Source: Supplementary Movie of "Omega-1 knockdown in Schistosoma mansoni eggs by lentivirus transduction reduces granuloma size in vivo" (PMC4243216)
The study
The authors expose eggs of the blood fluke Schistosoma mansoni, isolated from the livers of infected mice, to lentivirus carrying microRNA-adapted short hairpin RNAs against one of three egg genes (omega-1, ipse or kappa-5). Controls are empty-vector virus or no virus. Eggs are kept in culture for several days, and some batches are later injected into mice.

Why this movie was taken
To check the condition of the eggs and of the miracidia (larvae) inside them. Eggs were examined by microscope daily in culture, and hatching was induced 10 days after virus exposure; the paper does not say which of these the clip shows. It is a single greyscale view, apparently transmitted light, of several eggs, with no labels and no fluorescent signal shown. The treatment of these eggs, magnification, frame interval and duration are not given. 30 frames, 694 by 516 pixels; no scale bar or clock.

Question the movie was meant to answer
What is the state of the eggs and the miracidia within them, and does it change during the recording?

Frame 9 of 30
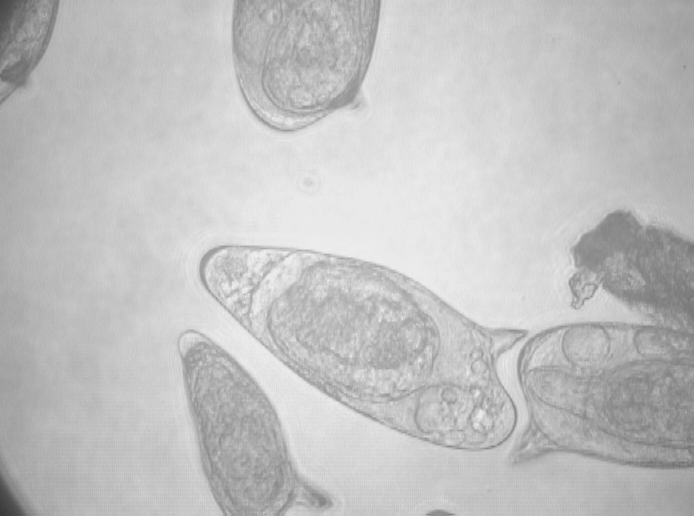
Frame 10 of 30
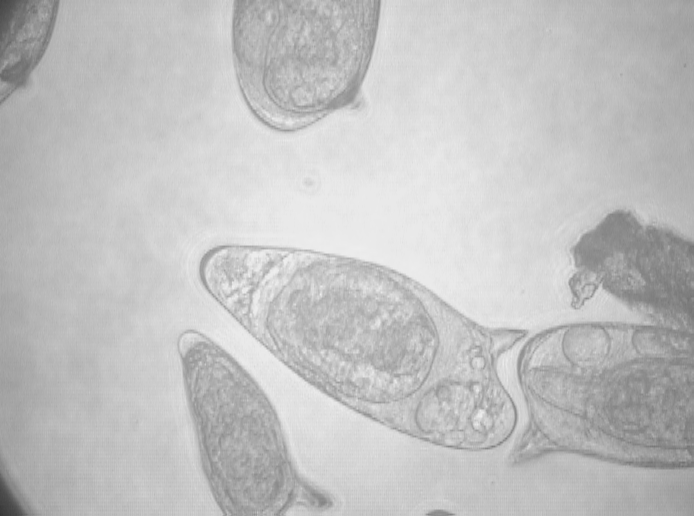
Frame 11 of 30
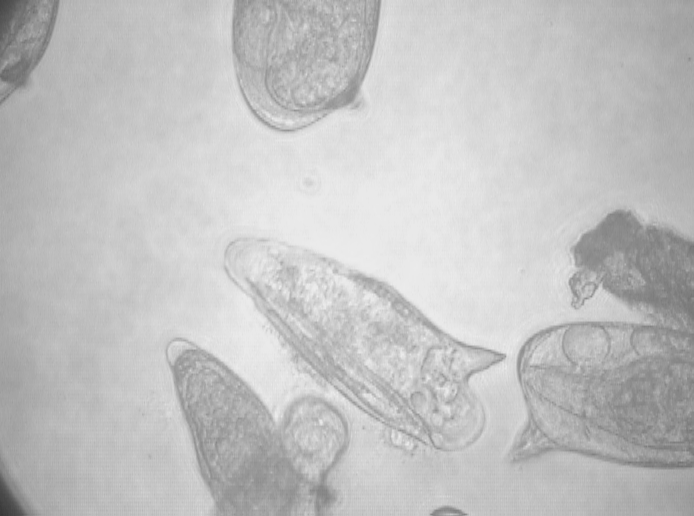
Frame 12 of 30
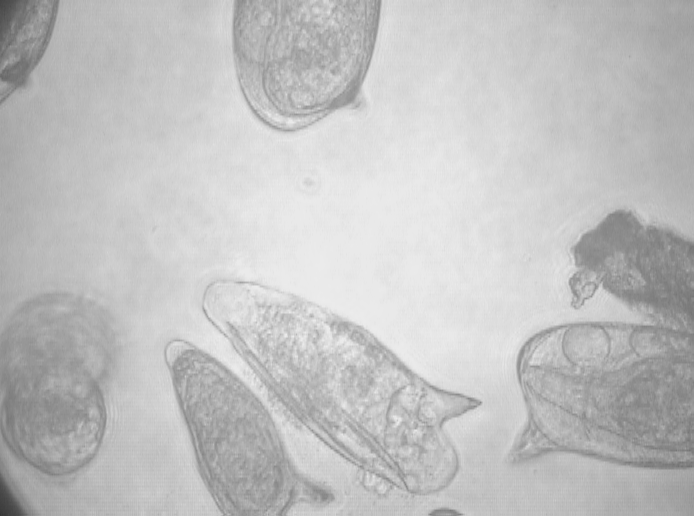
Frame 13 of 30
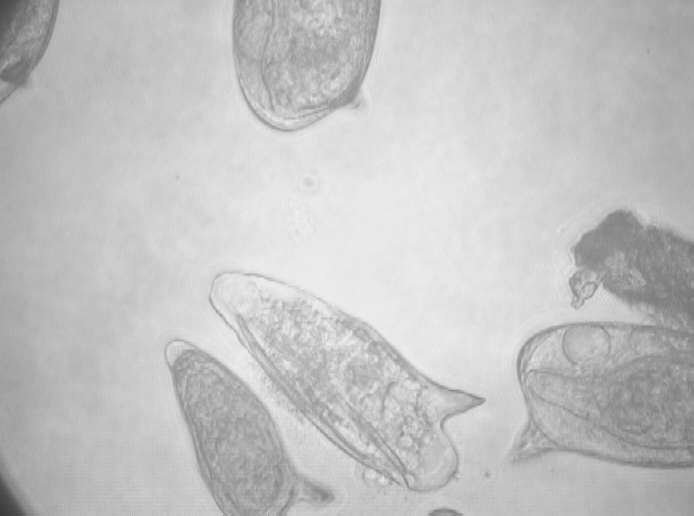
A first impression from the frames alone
The shell narrows and shortens once split and stays that way, as if it had been held open under load. Seen: between frames 10 and 11 the shell splits lengthwise, becomes about a fifth narrower and looks roughly a tenth shorter. It keeps these proportions through frame 30, so this is not a brief wobble. The spined pole also changes from a round lobe in frame 11 to a narrower tongue by frames 12-13, as if closing continued briefly. Established: schistosome eggshell is a cross-linked protein wall, and osmotic change is the main hatching cue. Inference: the intact shell may be elastically pre-stressed by internal pressure and spring inward on release, helping to squeeze the larva out. Caveat: the spine looks longer and more in profile after hatching, so the egg rolled or tilted. Roll alone would not narrow a circular cross-section, but tilt could explain the shortening.

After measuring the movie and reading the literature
One fluke eggshell looks smaller after splitting open
In the one blood-fluke egg seen to hatch in this film, the shell outline becomes about a fifth narrower and a tenth shorter within one frame and stays so, probably partly because fluid pressure had been stretching it, though tilting of the empty shell may add to the shortening.

What cannot be settled comes first: this is one egg, one focal plane and one movie, without three-dimensional data or a puncture test, so cause is inferred.

A larva leaves the central egg between frames 10 and 11, and the shell left behind has a smaller outline. In median images all 10 of 10 cross-sections are narrower, by 16-22%, and maximum width falls from 144 to 117.5 px. Pole-to-pole length falls from 355 to about 307 px and stays there to frame 30, apart from a few detector jumps. The intact egg above keeps its width, the right-hand region does not move, and an imposed 1% shrinkage is recovered. The left neighbour is a weak control, since it shifted and its readings moved in both directions. The observation is confirmed.

Did the shell contract, or only change pose? Roll cannot alter the axial distance from pole to spine tip, which fell to 0.89 (0.86-0.92). Tilt alone would need 28-30 degrees and would not narrow a round shell. Yet some tilt is likely: the spine looks longer, edge strength along the unsplit wall falls at the anterior half and rises near the spine, and the shortening is more than a pressurised spheroid should show for the measured narrowing (implied strain ratio about 1.3-2.1 against 1.8-3.4). Reshaping of the opened shell, with lips gaping in depth, could also narrow it. I put 60% on recoil as the main cause of narrowing, and 40% for the shortening.

Recoil fits known biology. A S. japonicum paper, the nearest I opened, describes lengthwise rupture, calls the shell 'now smaller' in a legend, proposes osmotic inflow and pressure, and cites Kusel (1970) that S. mansoni eggs swell before hatching. The S. mansoni egg's modulus is near 10 MPa; with an assumed 2 um wall, 20% hoop strain would need roughly 0.1 MPa, which osmosis could supply. Against it, no swelling occurs in frames 1-10, so any loading preceded the clip.

Whether recoil pushes the larva out is untested: the larva leaves between two frames, and muscle or swelling contents could do the work. Later closing is slight, about 2% at mid-width after frame 13; the change of the spined lobe is visible but unmeasured.

The source paper uses the movie only to show vitality; its text passages, four figures, graphical image and both supplementary figures do not show shell size or hatching. What remains new is a controlled measurement in one egg of a shrinkage already remarked on in a related species. Three-dimensional imaging before and after splitting, or cutting swollen eggs with immobile larvae, would decide it.

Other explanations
1) Rigid roll plus tilt of an unchanged shell: about 15% as the whole cause, but about 50% that it contributes noticeably. For: spine 35 to 46 px with broader base, egg displaced and turned about 10 degrees, focus trend along the wall, excess shortening. Against: giving all the shortening needs 28-30 degrees, placing the poles half an egg length apart in depth, although both poles and spine are resolved in frame 30 (end sharpness ant/post/spine 0.63/0.43/0.39, against 0.32/0.42/0.37 in frame 10; this index and the wall gradients disagree on the anterior end, so focus is not decisive). Tilt does not narrow a round section and roll does not shorten; narrowing by roll alone needs a section about 1.2-1.25 times wider than deep. 2) Opened shell changing cross-section without contraction (lips gaping in depth or rolling in, wall bowing): about 25% as main cause of the narrowing. For: two lip lines along the split. Against: does not readily shorten the unsplit wall unless it bows in depth, which one plane cannot show. 3) Zoom, drift or splice: under 2%. 4) Edge-finding error: under 2%.

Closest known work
Nearest: PMC2575399 (opened in passages; its videos and figures not viewed), hatching of S. japonicum. Same: lengthwise rupture; legend of Figure 1C says 'the now smaller shell' after rupture; model of osmotic inflow, internal pressure and larval muscle; cites Kusel 1970 that S. mansoni eggs swell before hatching. Left as new: a measured width and length change with controls, in one S. mansoni egg; recoil was not discussed in the passages read. PMC8939816 (opened in passages): S. mansoni egg modulus about 10 MPa; hatching used as a viability test. Kusel 1970 and Xu & Dresden 1990 not available to me; Kusel may already describe the shrinkage. PMC3656142 and PMC7815046 seen only in searches.

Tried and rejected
Swelling before the split: none found. Scale change or drift: rejected. Pure roll: rejected by axial distance. Pure tilt: disfavoured, not excluded as a contributor. Pure elastic recoil of a simple pressurised spheroid: predicts less shortening than seen. Hand-traced minimum widths replaced by median-image sections. Continued closing after frame 13: only about 2%. Ten title/abstract searches found no paper measuring shell recoil in schistosomes, a weak test of absence.

